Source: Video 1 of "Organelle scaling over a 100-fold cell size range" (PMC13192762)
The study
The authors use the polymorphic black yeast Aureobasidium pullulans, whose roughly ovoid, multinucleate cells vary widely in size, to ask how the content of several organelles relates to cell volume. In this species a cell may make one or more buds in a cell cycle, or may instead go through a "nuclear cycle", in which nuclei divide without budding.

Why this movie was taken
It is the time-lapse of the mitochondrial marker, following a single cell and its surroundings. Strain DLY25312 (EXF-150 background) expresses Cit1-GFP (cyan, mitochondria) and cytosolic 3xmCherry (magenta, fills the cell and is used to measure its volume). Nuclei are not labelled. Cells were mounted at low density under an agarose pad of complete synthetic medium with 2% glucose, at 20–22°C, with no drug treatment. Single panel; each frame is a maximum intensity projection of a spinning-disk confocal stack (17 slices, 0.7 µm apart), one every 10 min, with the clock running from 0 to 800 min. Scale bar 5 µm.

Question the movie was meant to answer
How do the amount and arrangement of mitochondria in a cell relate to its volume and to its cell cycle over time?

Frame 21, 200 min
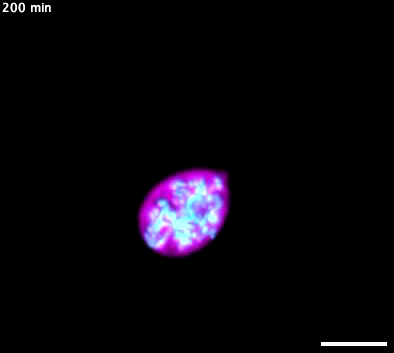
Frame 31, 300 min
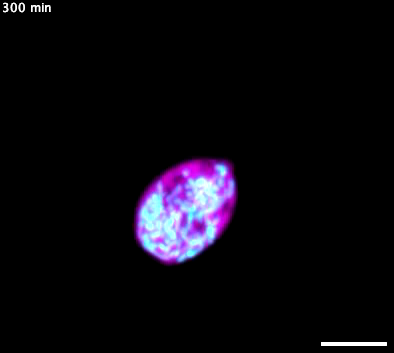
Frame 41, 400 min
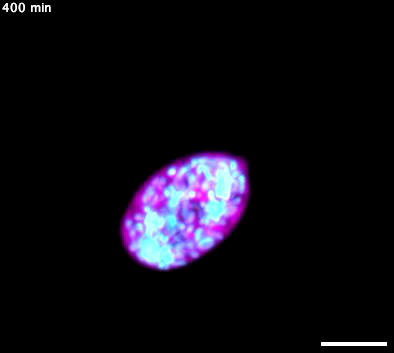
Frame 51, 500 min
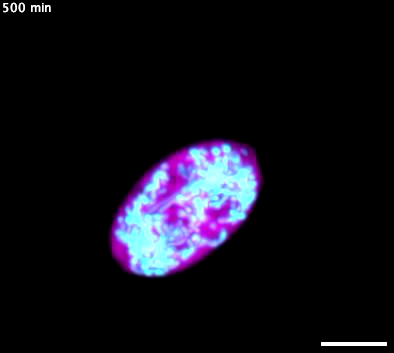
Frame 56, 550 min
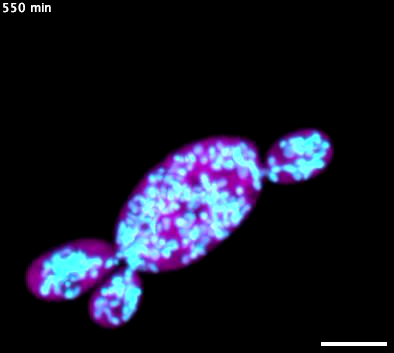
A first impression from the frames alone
Mitochondria repeatedly pull off the cortex and poles, in unbudded growth as well as after bud separation. Frames: at 160 min a cytosol rim surrounds the mitochondria; at 320-340 min cytosol caps appear and the nub pole holds only scattered rods; at 570 min the mother has a compact central mass inside a clear cortex; at 780-790 min the budding pole empties. Each time coverage recovers within tens of minutes. Inference: the recurrence (about 170-240 min) resembles the 220 min between budding rounds, so loss of cortical tethering could be a cell-cycle event that does not need a bud and could serve as a label-free cycle readout. Random drift remains possible with four events.

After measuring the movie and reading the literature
Mitochondria left one cell's edge near most mitoses
In one growing black-yeast cell, mitochondria briefly left the cell edge within about 20 minutes of 4 of the 5 nuclear divisions marked in the paper (2 of 3 without buds, 2 of 2 with buds), but one of the five largest retreats had no marked division and the cause was not tested.

A growing Aureobasidium cell usually carries mitochondria close to its edge. In this one cell they draw back several times. I outlined the mother in every frame and measured how far its edge lay from the nearest mitochondria. All four episodes the first reader listed are real: the rim-to-core ratio of the marker falls to 0.35 at 160 min, 0.37 at 330, 0.31 at 570 and 0.44 at 780, recovering within 10-30 min. With a fifth, missed episode near 20 min, they are the five strongest in the record.

Whether they belong to the cell cycle is less sure. The decisive tests, a nuclear label, 3D distances, more cells and arrested cells, cannot be run here. The paper does mark this cell's mitoses in Figure 2F, at about 160, 340, 552, 622 and 770 min. Four of five have a large withdrawal within 20 min: two of three in unbudded growth, two of two with buds. Random placement would do this about one time in a hundred, although metrics and windows were chosen afterwards and matching on the exact frame is mostly far from significant. Fading of the dark cytosol shadows, which I take as mixing into dividing nuclei, accompanies the events at 160 and 340 min.

Several results go against the link. At 620 min the fading is strongest and a mitosis is marked, yet mitochondria stay at the edge. The largest withdrawal, near 20 min, has no marked mitosis. Frame by frame, withdrawal hardly follows the fading (r 0.16). The right daughter shows no withdrawal when its cytosol is smoothest. In nuclear cycles withdrawal comes at or just before the mark; in budding cycles it comes 10-20 min after, as mitochondria heaped at the bud necks leave that pole. Two separate processes are therefore a serious rival, and the marked mitoses are too unevenly spaced for the regular-period argument.

The cause is untested. Loss of a cortical tether was not imaged; loss of the interphase microtubule array, which the companion paper reports for this species, would do as well. No other movie carries a mitochondrial marker; in the ER movie, by eye, cortical patches persist through mitosis.

The paper reports mitochondrial amount, not position, and calls density fluctuations not obviously linked to cell-cycle phase. Its still panels miss all four events. The nearest paper opened, the companion, covers delivery into buds. I judge the observation confirmed, a link to mitosis about even odds, and the tether and label-free clock unsupported. The authors' 3D stacks of the other two cells in Figure 2F would be the direct test.

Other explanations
1. Two different processes: a mitotic rearrangement at 160 and 330-340 min, and release from bud-directed transport after bud separation at 570 and 780. For: mitochondria pile up at bud necks at 540-550 and 750-770 min, then leave that pole at 560-570 and 780-790; the phase differs; the bud-free mitosis at 622 lacks the effect. About 35%, overlapping the main reading. Against a purely bud-linked cause: 2 withdrawals occur with no bud.
2. Chance drift in one cell sampled every 10 min. For: 1 of 5 large peaks off-phase, 1 of 5 mitoses empty, post hoc metrics. Against: p about 0.01. About 25%.
3. Loss of interphase microtubules at mitosis rather than of a cortical tether, as mechanism. For: PMC13131616 says A. pullulans has an extensive interphase microtubule network; fission yeast mitochondria attach to microtubules (PMC10112971, search listing only). Untested.
4. Focus, drift or display artefact: under 5% for the first three events. The cherry outline is steady, neighbouring frames recover, and at 570 min the right daughter keeps its rim mitochondria (rim/core 0.89). For 780-790 min, the hypha also shows clear zones and Cit1 density falls in Fig. 2F, so crowding or stress may contribute.
5. Nuclear or vacuole bulk pushing mitochondria about: untested.

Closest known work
Nearest paper opened: PMC13131616 (companion; passages). Same species and marker: mitochondria enter buds 11.4 min after emergence, delivery plateaus after about 40-45 min, mitosis at 63.5 and cytokinesis at 70 min. Left as new: withdrawal from the mother's edge, and its occurrence in unbudded cycles (2 of 3 in one cell).
- PMC13192762 (source; passages opened): same cell and mitosis times; content only.
- PMC9010424, PMC9173699 (search listing only): S. cerevisiae Mmr1 breakdown frees mitochondria from the actin-myosin machinery in the daughter. Similar to release after budding; differs by being in the bud.
- PMC10112971 (search listing only): fission yeast mitochondria-microtubule attachment. Possible mechanism, other organism.
- PMC4538849 (search listing only): human mitochondria move to the periphery at the end of mitosis via Miro/Cenp-F. Same kind (cell-cycle redistribution), animal cells.
Nine searches found no report of mitochondria leaving the cortex at mitosis in a multinucleate budding fungus; they cover titles and abstracts of open papers only.

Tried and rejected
- Centroid offset as a measure of withdrawal: no significant association (shift p 0.06-0.24).
- Exact-frame alignment to mitosis: not significant.
- Daughter cells: the two left daughters were merged and their outline leaked into neighbours, so they are not used; the right daughter shows no withdrawal at its smoothest-cherry frames, 640 and 710 min.
- Cherry homogenisation as a stand-alone mitosis clock: clear at 160, 340 and 620, slight at 550, absent at 770; also high near 30, 80 and 210, so not reliable alone.
- Regular period: withdrawals are 170, 240 and 210 min apart, but marked mitoses are about 180, 212, 70 and 148 min apart, so the regular-period argument fails.
- Global focus or drift artefact: rejected except for possible crowding at 780-800 min.

